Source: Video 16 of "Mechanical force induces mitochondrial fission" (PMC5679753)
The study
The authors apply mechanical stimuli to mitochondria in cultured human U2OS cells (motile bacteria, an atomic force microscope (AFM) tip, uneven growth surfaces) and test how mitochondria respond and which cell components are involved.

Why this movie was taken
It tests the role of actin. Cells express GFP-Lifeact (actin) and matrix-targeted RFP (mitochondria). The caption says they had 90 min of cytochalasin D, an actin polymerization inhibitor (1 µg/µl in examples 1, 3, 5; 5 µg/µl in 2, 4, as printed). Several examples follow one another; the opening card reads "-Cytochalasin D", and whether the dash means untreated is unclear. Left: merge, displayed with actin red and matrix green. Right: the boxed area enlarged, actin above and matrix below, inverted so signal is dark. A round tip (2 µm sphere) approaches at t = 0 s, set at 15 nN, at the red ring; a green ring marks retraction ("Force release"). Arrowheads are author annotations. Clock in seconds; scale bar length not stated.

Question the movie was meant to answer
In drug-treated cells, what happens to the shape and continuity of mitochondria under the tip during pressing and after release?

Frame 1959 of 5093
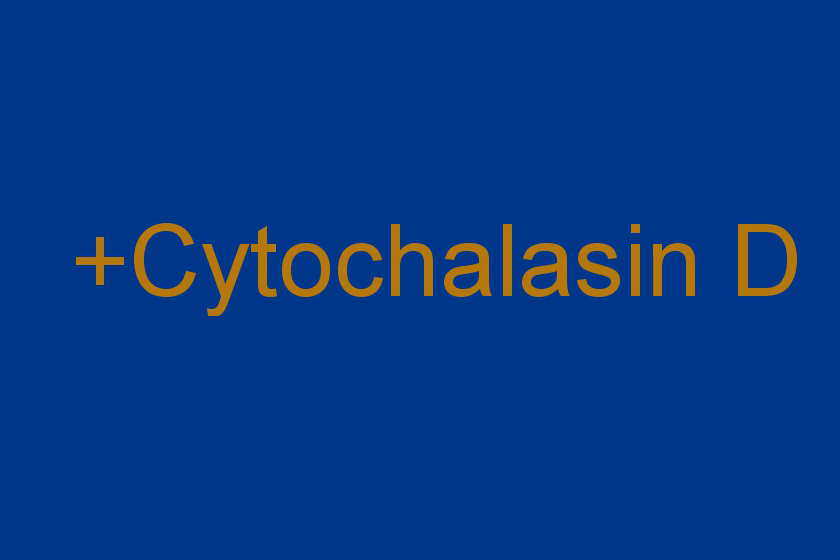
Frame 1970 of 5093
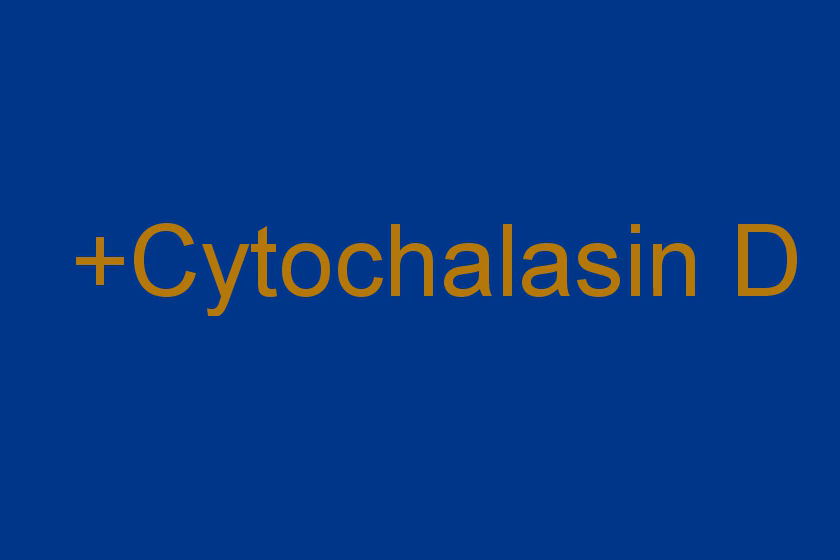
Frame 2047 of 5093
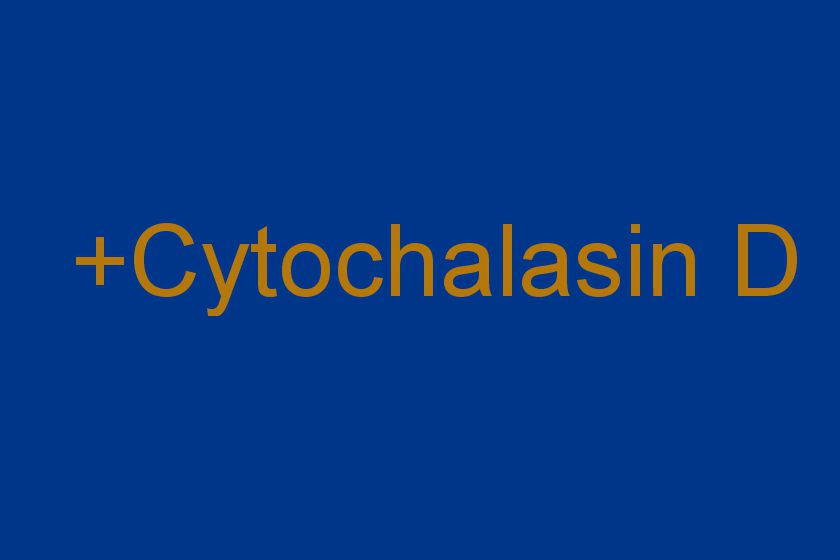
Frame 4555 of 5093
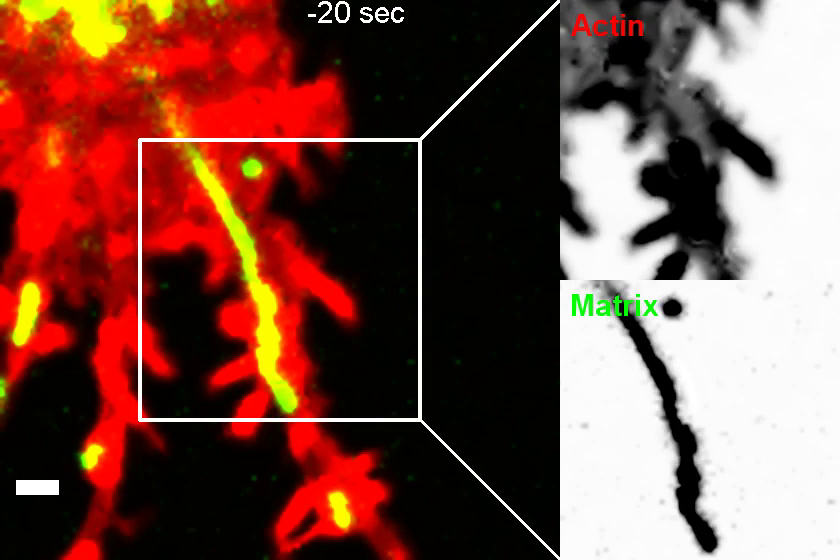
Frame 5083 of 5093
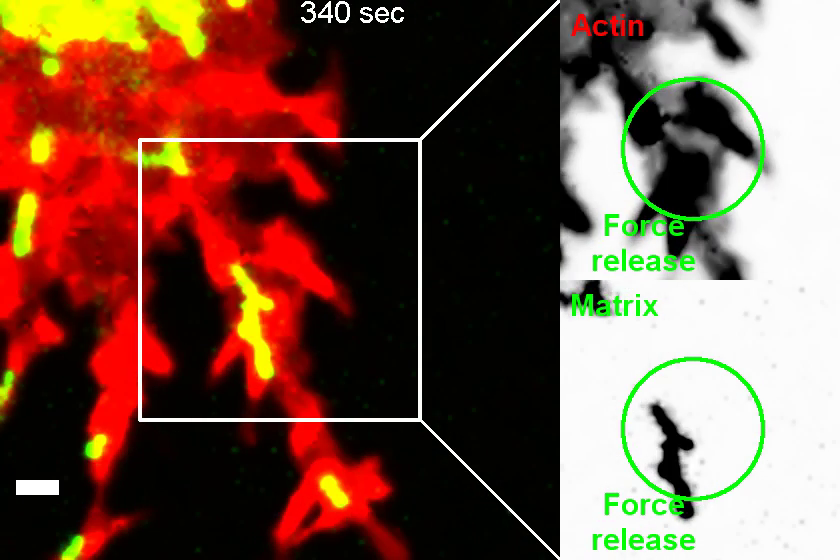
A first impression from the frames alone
Cytochalasin D changes how actin clears under the tip: an immediate drop instead of gradual clearing. My earlier notes record a Lifeact fall of about 40-75% in the first pressed image of every treated cell, against under 20% in the untreated cells, which kept clearing for one to three minutes. In the fifth treated cell a pale core is open at 0 s (4647) and looks similar at 90-100 s. In untreated cells the core appears over tens of seconds (436, 581; 1017, 1162; 1598, 1743). Inference: the intact cortex may yield by turnover or slow flow, and the drugged cortex by immediate displacement. If so, the same 15 nN gives different loading histories, and the actin test of fission is also a mechanics test.

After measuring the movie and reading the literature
Drugged cells lose tip actin signal at once
When a 2 µm bead presses a cell, the actin signal beneath it drops at once in all five cells treated with cytochalasin D but fades later in all three untreated cells; in two of those three the mitochondrion below was already disturbed while actin was nearly unchanged, and why is untested.

Why actin gives way differently under an AFM bead cannot be settled here: the movie has no depth trace, no volume marker and unmatched cell shapes. What can be tested is timing.

The cards give three untreated and five treated examples. At the ring centre Lifeact changed by 6, 17 and -5% in untreated cells between -10 s and 0 s, and fell 38-75% in treated cells: 5 of 5 against 0 of 3, exact p = 1/56. It is local and survives drift correction and exclusion of saturated pixels. Measured instead where signal ends palest, T4 falls only 12% against 21% in U2, so separation depends on using the ring centre. "Gradual" also needs qualifying: one untreated trace rebounds midway and another starts only after about 40 s.

Was the tip pressing at 0 s in untreated cells? In two of three, mitochondrial signal was lost beyond the change outside the ring (0.71 vs 0.39; 0.56 vs 0.20), while Lifeact at those same pixels was 0.98 and 0.91. The third shows no excess loss (0.44 vs 0.39), so late loading may explain it. Treated cells gave 0.54-0.87 at such pixels, the highest, T3, being saturated and close to U2. Later clearing at the same pixels is seen only in U2, whose mitochondrial signal meanwhile partly returned. In drug-free Video 11, ER left the contact zone by 78-87% in the first pressed image, 3 of 3 cells.

I favour, at about 45%, a continuous actin sheet that is compressed and then creeps, against drugged material pushed aside at contact; Lifeact brightens beside the contact in two of five treated cells. This mechanism is inferred. Turnover is the weaker half of the reader's idea: 0.55-0.90 of the lost signal returned one frame after release in untreated cells, though Lifeact refill could mimic this.

The main rival is geometry: treated cells have shrunk into narrow branches, only partly filling the ring in three of five. Two with nearly filled rings behave alike. Slow loading is the second rival.

"Different loading histories" is therefore partly supported: actin differs in time, but mitochondria were disturbed at 0 s in all five treated and two untreated cells. The paper's conclusion that fission does not need intact actin is not undermined.

The paper prints treated panels at 0 s (Fig 4F) and notes that cortical actin buffers force, without comparing clearing. Its other AFM figures show no actin. The nearest work opened addresses indentation geometry or second-scale relaxation. Faster yielding of weakened actin is expected; the organelle-before-actin order is less ordinary and rests on two cells.

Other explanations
1) Cell geometry and marker pool, about 30%. Treated cells are narrow, bright branches; signal filled 43, 63 and 58% of the ring in T1, T2, T4 (98, 88% in T3, T5) vs 100% in 3 of 3 untreated. The tip may push a branch aside or squeeze out aggregates and diffuse Lifeact. For: Fig 4E, brightening beside the contact. Against: T3 and T5 behave alike in nearly filled rings. Not separable without a volume marker.
2) Slow or late loading in untreated cells, about 20%. For: U3, where mitochondrion and actin respond only from 30-40 s; non-monotonic U1; prompt return on release; U2's matrix signal rebounding. Against: mitochondria disturbed at 0 s in U1 and U2; Video 11 ER gone at 0 s, though those are other cells.
3) Focus, bleaching or display scaling, about 5%. For: focus changes in U1 and U3, clipping, possible bleach correction. Against: small change outside the ring, local effect, survives registration and unsaturated pixels; clipping in T3 would hide, not create, a drop.

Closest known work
Nearest opened: PMC6453879 (passages): AFM plus confocal imaging of actin and membrane under a spherical tip, including latrunculin A cells; same imaging idea, but the passages concern indentation geometry, not clearing over time. PMC13008352 (passages): AFM indentation with latrunculin; second-scale surface relaxation, trend to faster equilibration, amplitude unchanged; no Lifeact under the tip in the passages read. PMC5988700 (passages): force-curve rupture events read as local actin failure; no imaging of clearing under a bead. PMC5679753 (source, opened): same movie, shows treated Lifeact at 0 s without measuring it. Openings only: PMC2917357 (transient stretch promptly lowers F-actin, slow recovery), PMC3846871 (AFM compression of axons with cytochalasin D). Left as new: the treated/untreated timing difference in Lifeact under a held tip, and the mitochondria-before-actin order in 2 untreated cells. That actin drugs soften cells is established knowledge.

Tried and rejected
Drift: best shifts 0-3 px, no change in result. Saturation: unsaturated pixels keep the gap. Global dimming or refocus as sole cause: effect confined to the tip. General slow indentation in drug-free cells: against Video 11 ER and U1, U2 mitochondria; not excluded for U3. Turnover: disfavoured by prompt return, not excluded. Palest-spot position: T4 falls only 12% there, below U2's 21%, so the groups separate at the ring centre but overlap by this rule. Ten literature searches gave no direct match; earlier AFM-actin work recalled from memory was not retrieved.

